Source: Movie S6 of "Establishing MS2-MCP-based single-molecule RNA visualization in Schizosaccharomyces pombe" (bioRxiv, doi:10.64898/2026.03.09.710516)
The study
The authors adapt the MS2-MCP system to living Schizosaccharomyces pombe. An RNA carries MS2 stem-loops, which are bound by MCP fused to the green, photostable tandem StayGold (tdSG). They test promoters and localization signals for MCP.

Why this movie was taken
It tests a second gene, the cyclin cdc13, with a 12-repeat tag. Top: cells with cdc13-sfGFPcp-12xMS2 (stem-loops in the 3'UTR). Bottom: control cells with cdc13-sfGFPcp and no MS2. Both express MCP-tdSG, with a nuclear localization signal, from the mad3 promoter. Cdc13 protein carries an internal superfolder GFP; earlier work reports that it is enriched in the nucleus. Cdc13 protein and MCP-tdSG both appear in the same green channel, so colour alone does not separate them. The first frame is a transmitted-light view; fluorescence is shown as maximum intensity projections of Z-stacks (widefield, deconvolved, 30 °C), every 6 s, clock 0 to 276 s. No scale bar.

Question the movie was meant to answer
How does green signal in cells with the MS2 tag compare, in distribution and over time, with that in cells without it?

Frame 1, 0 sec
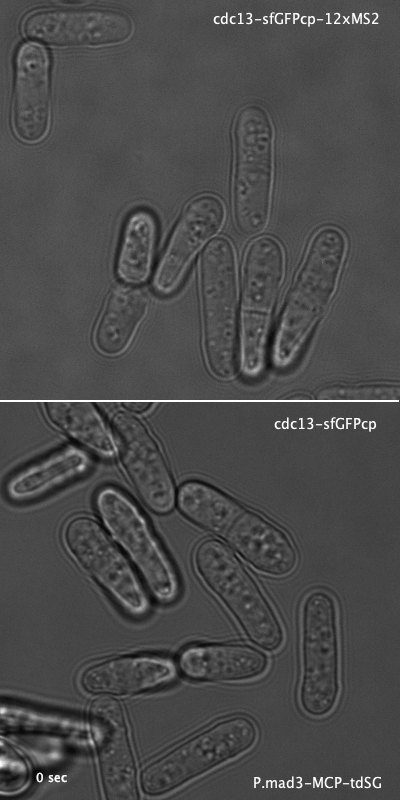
Fission yeast are rod-shaped cells that grow at their tips and divide by building a septum across the middle. Cdc13 is their main mitotic B-type cyclin. From other work, it accumulates through G2, activates the kinase Cdc2 (Cdk1) to drive mitosis, and is destroyed via the APC/C at anaphase, so its mRNA must be translated afresh each cycle. In the tagged strain, each cdc13 transcript carries twelve 3'UTR stem-loops that MCP-tdSG can coat, so a single mRNA could become a compact, mobile point of signal. The nuclear localization signal should hold unbound MCP in the nucleus, leaving a dark cytoplasm against which exported mRNAs could stand out. Nuclear signal alone is ambiguous, since Cdc13-sfGFP also concentrates there; the strain without loops shows what protein and free MCP produce together.

This transmitted-light view says nothing yet about RNA or cyclin. Both strains have intact rods of ordinary shape, with no obvious harm from the tag. The populations are asynchronous: a tagged cell in the lower cluster has a clear septum, as does a control cell, while other rods lack one and are probably mostly in G2. Cyclin levels should therefore differ between cells. The granules inside are refractile organelles or inclusions, not RNA.

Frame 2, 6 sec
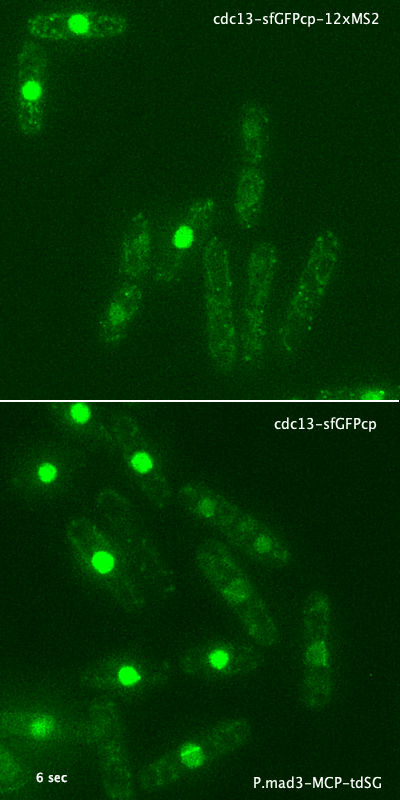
The tagged cells carry many discrete points of signal in the cytoplasm, as expected if MCP-tdSG coats exported cdc13 mRNAs. Control cytoplasm is mostly hazy with only a few faint specks, so the points largely depend on the loops. They occur in tagged cells both with and without a bright nucleus, so the mRNA is apparently present even where cyclin protein is low.

Intensely bright nuclei appear in some cells of both strains, so they probably report accumulated Cdc13-sfGFP. One of these cells is apparently in mitosis: in the lowest complete control rod, a short bar, brighter than the rest, crosses the round nucleus near one side. Cdc13 is known to bind spindle pole bodies and the mitotic spindle [PMC12440626], so the bar is probably a short spindle. The upright control rod has a weaker nucleus with a similar bar along one edge, and the rod beside it also has a weak nucleus. The septated control cell has two weak nuclei, and the septated tagged cell lacks a bright one, fitting cyclin destruction at anaphase. Weak control nuclei could hold leftover or newly made Cdc13, or free MCP. Many other bright nuclei are saturated, hiding any transcription sites, and one fluorescence frame cannot show movement.

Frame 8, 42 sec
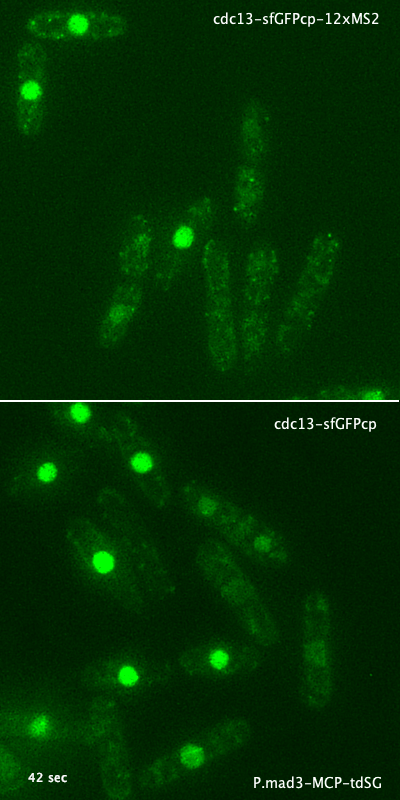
Two control cells are now losing nuclear Cdc13 far faster than their neighbours, so they are probably destroying it as they leave metaphase. From 6 to 42 s, the weak nucleus of the rod next to the septated cell loses about 40% of its signal and that of the upright rod about 27%, whereas the septated cell's two nuclei lose only about 5%. Bleaching alone would not pick out single cells, and the cytoplasm of these rods does not brighten, so the cyclin is not simply moving out of the nucleus. The lowest complete rod has begun a slower loss, about 13%, and its spindle-like bar is weaker. Other bright nuclei hold their positions and stay bright; the slight fading shared by both strains is probably bleaching.

The tagged cells keep their scattered cytoplasmic points, but most of the pattern is redrawn at every 6 s step. A bright point near one tip of a long rod at 36 s is gone by 42 s, when another stands out at the tip of a rod nearby. This fits individual MCP-coated cdc13 mRNAs diffusing through the cytoplasm, too fast for most to be followed here; a vanished point need not mean decay, and some may be missed while the Z-stack is collected. Control cytoplasm remains hazy with only faint specks, supporting loop dependence.

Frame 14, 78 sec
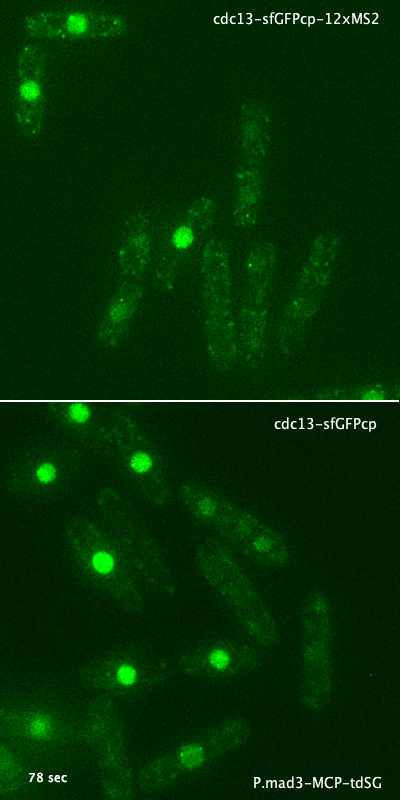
Cyclin destruction continues in the dividing control cells. By 78 s the weak nucleus of the rod beside the septated cell has almost merged into its cytoplasm, the upright rod's nucleus has lost about half its starting signal, and the lowest rod's still bright nucleus about a third, with its spindle-like bar fading. The septated cell's nuclei have lost only about 10% by then, so bleaching explains just a small part. From other work, APC/C-driven Cdc13 loss starts at the metaphase-to-anaphase transition [PMC12440626], and these cells probably are at or past it.

In the tagged strain, one cdc13 mRNA particle appears to be held in place while most others keep moving. In a cell with little nuclear cyclin, a bright point on the flank near one tip stays almost stationary from 42 to 66 s and is barely detectable from 72 s. Brief tethering to a cortical structure, or confinement against the cell edge, could explain this. It might also be a cluster of mRNAs or an MCP aggregate. Its loss could mean release, movement out of the Z-stack, bleaching or decay. Elsewhere points appear in new places at most steps, as expected for freely diffusing mRNPs, while control cytoplasm shows only haze and weak specks.

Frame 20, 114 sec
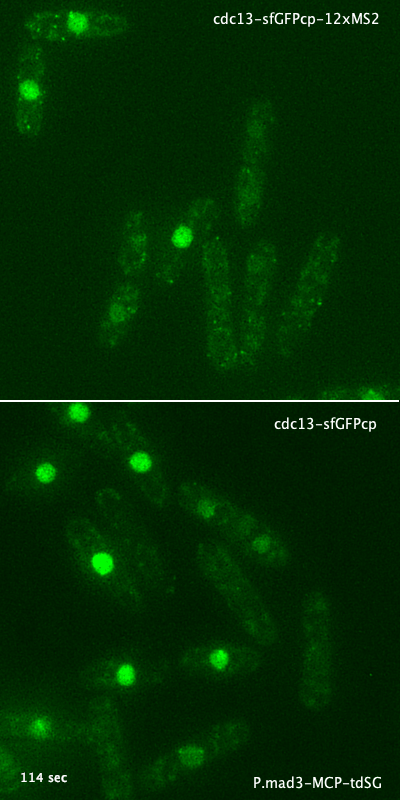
The lowest complete control rod goes on destroying its Cdc13: its nucleus has now lost about half of its starting signal, while the septated cell's nuclei are down by only about 10-15% and the saturated nuclei nearby stay bright. The spindle-like bar is no longer clear, and the cytoplasm fades rather than brightens, so degradation fits better than export. The two rods that began losing cyclin earlier now have nuclei barely above, or level with, their cytoplasm. In these cells free MCP therefore adds little to nuclear brightness, despite its nuclear localization signal. No tagged cell shows a comparable loss.

Tagged cells keep a pool of mobile, MCP-coated cdc13 mRNAs in the cytoplasm, and nothing suggests that this pool is being cleared. Points appear in new places at almost every step: one long tagged rod shows several strong points together at 96 s, but they are not in the same places at 102 s. Diffusion explains this better than bursts of synthesis or decay, which would probably change the pool more gradually. At 78 s a bright point sits beside a faint, probably nuclear region in another tagged rod, then is lost by 84 s. That is brief for a transcription site, which in other systems often persists for minutes, so a passing mRNA is more likely. Other points barely move between 102 and 108 s, so short pauses may recur.

Control cells still lack comparable bright, changing points.

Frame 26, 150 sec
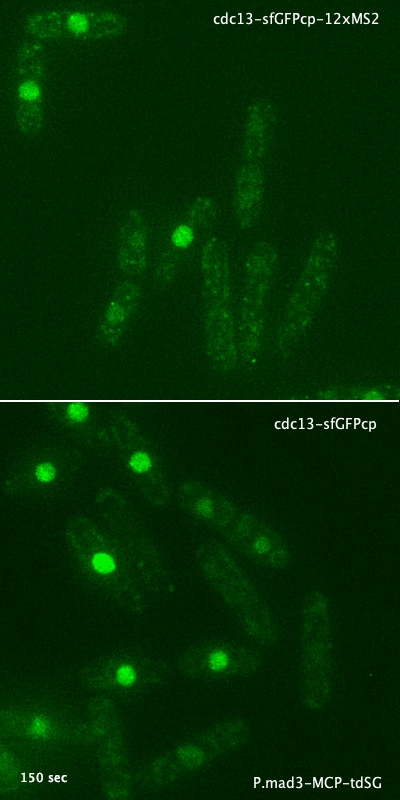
The tagged cells keep redistributing their MCP-coated cdc13 mRNAs without visibly gaining or losing the pool. In two adjacent long rods, points recur near the same end at 120 to 138 s, but by 144 s one of these rods shows a short row of points in mid-cell, which is gone at 150 s as its neighbour shows one at the tip. The mRNAs therefore visit tips without obviously accumulating there, arguing against stable polar anchoring. Fewer points stand out at 150 s than at 144 s, but one 6 s step is within the usual fluctuation, so this is not evidence of decay.

A faint speck at the edge of a control cell stays in place throughout. It cannot be loop-bound mRNA, and is perhaps autofluorescence or an MCP or Cdc13 aggregate. It also cautions that a brief pause in a tagged cell need not mean a tethered mRNA.

In the lowest control rod, Cdc13 destruction has gone further: the nucleus, among the bright ones at the start, has lost about two-thirds of its signal and is now weaker than the nuclei of the septated cell. Its neighbours remain bright, so this is a property of that cell's cycle stage and not of the imaging. The nucleus keeps its place in mid-cell with no visible splitting, so a move out of focus is unlikely to explain the loss.

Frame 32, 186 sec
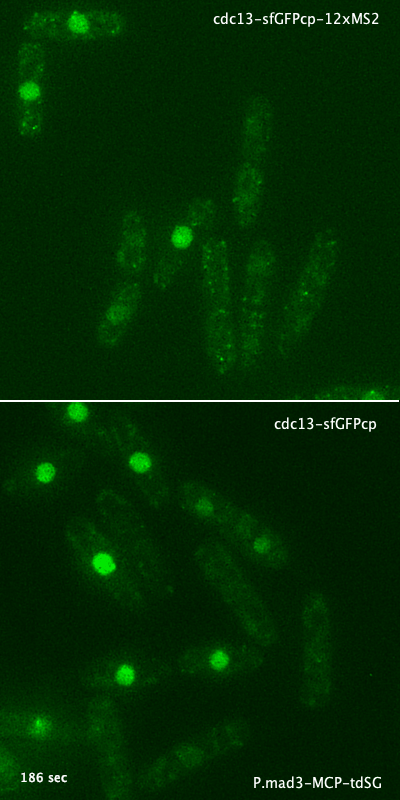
The tagged cells keep a largely mobile pool of MCP-coated cdc13 mRNAs, but two points now look confined. In a long rod with little nuclear cyclin, a point on the flank near one end recurs at almost the same place from 156 to 180 s, brightest at 162 s, and by 186 s is no longer distinct there. This is about as long as the earlier pause, so cortical tethering, trapping at the cell edge or an aggregate all remain possible.

In the rod at the edge of that cluster, one or two points recur close to mid-cell at every step, wandering about a micrometre. As an interphase nucleus usually sits there, a transcription site is possible, but this cell's nucleus is not clearly outlined, and mRNAs passing nearby could look the same. By contrast, a bright tip point in another cell at 156 s is gone 6 s later.

Controls still lack such points. The lowest control rod has now lost about three-quarters of its nuclear Cdc13 signal, leaving a faint disc slightly brighter than the cytoplasm, as expected when APC/C-driven destruction nears completion. The other cyclin-rich nuclei persist in both strains.

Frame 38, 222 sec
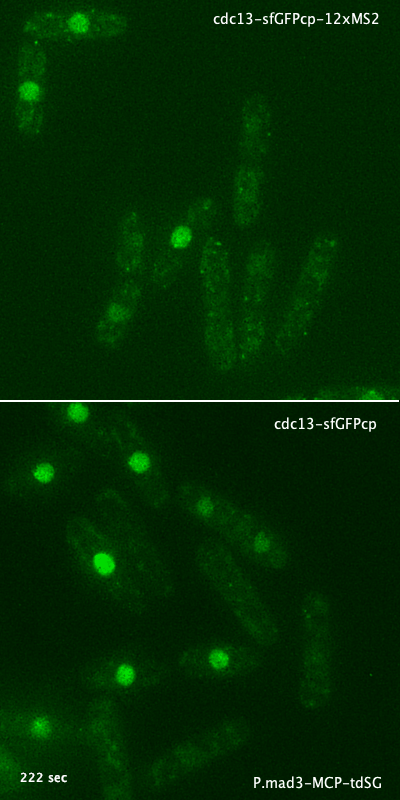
The tagged cells now give the clearest evidence that a few MCP-coated cdc13 mRNAs are held in place while most diffuse. In the rod at the edge of the lower cluster, a point on the flank near one end appears at 198 s and stays almost stationary through 222 s. In a neighbouring long rod, another recurs near one end, closer to the flank than the midline, from 192 to 216 s, and is not distinct at 222 s. Free mRNPs would probably disperse over this time, so these may be tethered near the cortex or on an organelle; small MCP aggregates remain possible.

The mid-cell point in the edge rod, bright at 186 s, does not persist there, which weakens my transcription-site suggestion.

Control cells show no comparable points. The lowest control rod has almost completed Cdc13 destruction: its nucleus is now hard to tell from its cytoplasm. Bright nuclei in the other cells persist in both strains but look slightly weaker, as does the tagged cytoplasm, consistent with bleaching and not with cyclin destruction or mRNA decay.

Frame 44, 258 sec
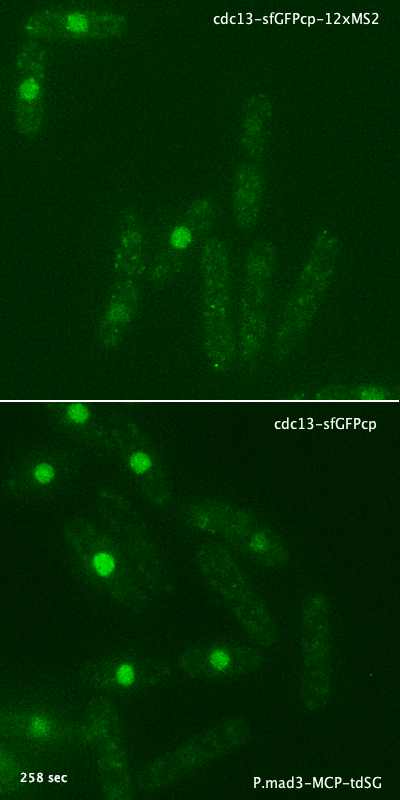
The septated control cell now seems to complete division. Between 228 and 234 s one daughter swings abruptly out of line with its sister, bending at the septum, and then stays there. In fission yeast, glucanases digest the primary septum and the flanking wall, and turgor pressure then drives a sudden, often hinge-like separation. That explains a change within one or two frames better than growth would. The nucleus of the moving daughter looks smeared at 228 s, is displaced by 234 s and is then faint. It has probably shifted in depth or been disturbed by the movement, since its sister keeps its signal, so this need not be loss of Cdc13 or MCP.

In the tagged cells, mobile points persist. One stays near the tip of the edge rod from 222 to 240 s, and another stands at a long rod's tip at 252 and 258 s. Transient retention at tips is therefore plausible, though aggregates remain possible. The remaining cyclin-rich nuclei persist in both strains, while the lowest control rod shows almost no nuclear signal and no sign of regaining it.

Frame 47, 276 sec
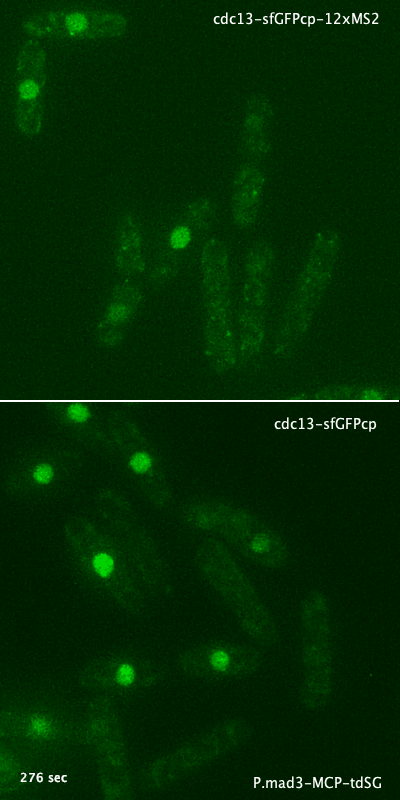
The tagged cells end the movie with the same mobile pool of MCP-coated cdc13 mRNAs. The point at the long rod's tip, present since 252 s, holds until 264 s and is mostly lost by 270 s, while other points near that end change at every step. This fits brief retention followed by release, although movement out of focus or bleaching would look the same. In the edge rod, a weaker point recurs on the flank near the tip from 264 to 276 s. Confinement therefore seems occasional and short-lived, without obvious build-up at tips.

Control cells never show a comparable population of bright, changing points, so these depend on the loops and most probably report cdc13 mRNA. Bright nuclei occur in both strains and mainly reflect Cdc13 protein. Tagged cells with dim nuclei still contain points, so low cyclin does not require absent mRNA; control at translation or protein stability could explain this. Protein destruction is seen directly in the control strain: three rods have emptied their nuclei of Cdc13 during the movie, two within about the first 100 s and the lowest over almost its whole length. No bright tagged nucleus does the same, so what happens to the mRNA during cyclin destruction is not shown. Fading elsewhere remains consistent with bleaching.

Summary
MCP-tdSG coats cdc13 mRNAs that carry twelve stem-loops, making them points of signal, while Cdc13-sfGFP marks the nuclei of cyclin-rich cells. From 6 to 276 s, the tagged cells keep many cytoplasmic points. Most change position at every 6 s step, as expected for diffusing mRNPs; a few stay in place for 20-30 s, for example near a cell flank at 198-222 s. The control cells contain mainly haze and faint specks. Signal fades gradually in both strains, probably by bleaching; allowing for this, the number of tagged points falls only slightly.

Three control rods visibly lose nuclear Cdc13. The lowest starts with a bright, spindle-like bar across its nucleus; its nuclear signal falls by half by 114 s and by about 85% by 276 s. The upright rod and the rod beside the septated cell lose their weaker nuclear signal within about 100 s and 60 s. The nucleus of the septated cell that stays in view loses only about 23% in 276 s, so these cells probably destroyed Cdc13 on leaving metaphase. Their nuclei end near the level of the cytoplasm, so free MCP adds little to nuclear brightness there. Between 228 and 234 s, the septated control cell bends abruptly at its septum, consistent with daughter separation.

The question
Tagged cells contain numerous bright cytoplasmic points whose positions change between frames, whereas control cells have diffuse cytoplasm with few, weak specks, some of them stationary. In similar cell areas, about 20 bright points per frame stand out in the tagged strain against about one in the control, where they tend to stay in the same place. The difference is clear at 6, 42 and 150 s and remains at 276 s, though fainter. Bright nuclei occur in both strains, so they do not report the loops and mainly reflect Cdc13 protein. The movie answers the comparison clearly: the mobile points depend on the MS2 tag and most probably are cdc13 mRNAs. It answers only partly how individual mRNAs behave, because 6 s steps break most tracks, and bright cyclin could hide nuclear transcription sites. It does not show that each point is one intact mRNA.

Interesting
1. Three control nuclei lose Cdc13, one with a spindle-like bar at the start. This probably reflects APC/C-dependent destruction, which begins at the metaphase-to-anaphase transition [PMC12440626]. I am confident for the lowest rod, because neighbours persist, its cytoplasm does not brighten and a control cell in the companion 24-repeat movie shows the same sequence; less so for the others, already weak at the start. A spindle or spindle-pole marker, and an APC/C mutant, would test it.

2. Tagged cells with dim nuclei, including the septated one, still contain many points. Cdc13 mRNA may therefore persist when cyclin is low, leaving protein abundance to translation or degradation. I am moderately confident, but no tagged cell is seen losing its cyclin here, and the loops could stabilise mRNA or decay fragments. Single-molecule FISH on untagged cdc13, with cell-cycle markers and separate coding and 3'UTR probes, would test it.

3. A few points pause near flanks or tips (42-66, 198-222 and 252-264 s). About a third of bright tagged points have a point at nearly the same place 6 s later, against under a tenth after two minutes, so some retention or slow movement is likely. They could be mRNAs tethered to cortex or endoplasmic reticulum, or translating in polysomes; confidence in any cause is low, as MCP aggregates remain possible and the few bright control specks are stationary too. Faster tracking with organelle markers, a translation inhibitor and an unrelated tagged mRNA would help separate these.

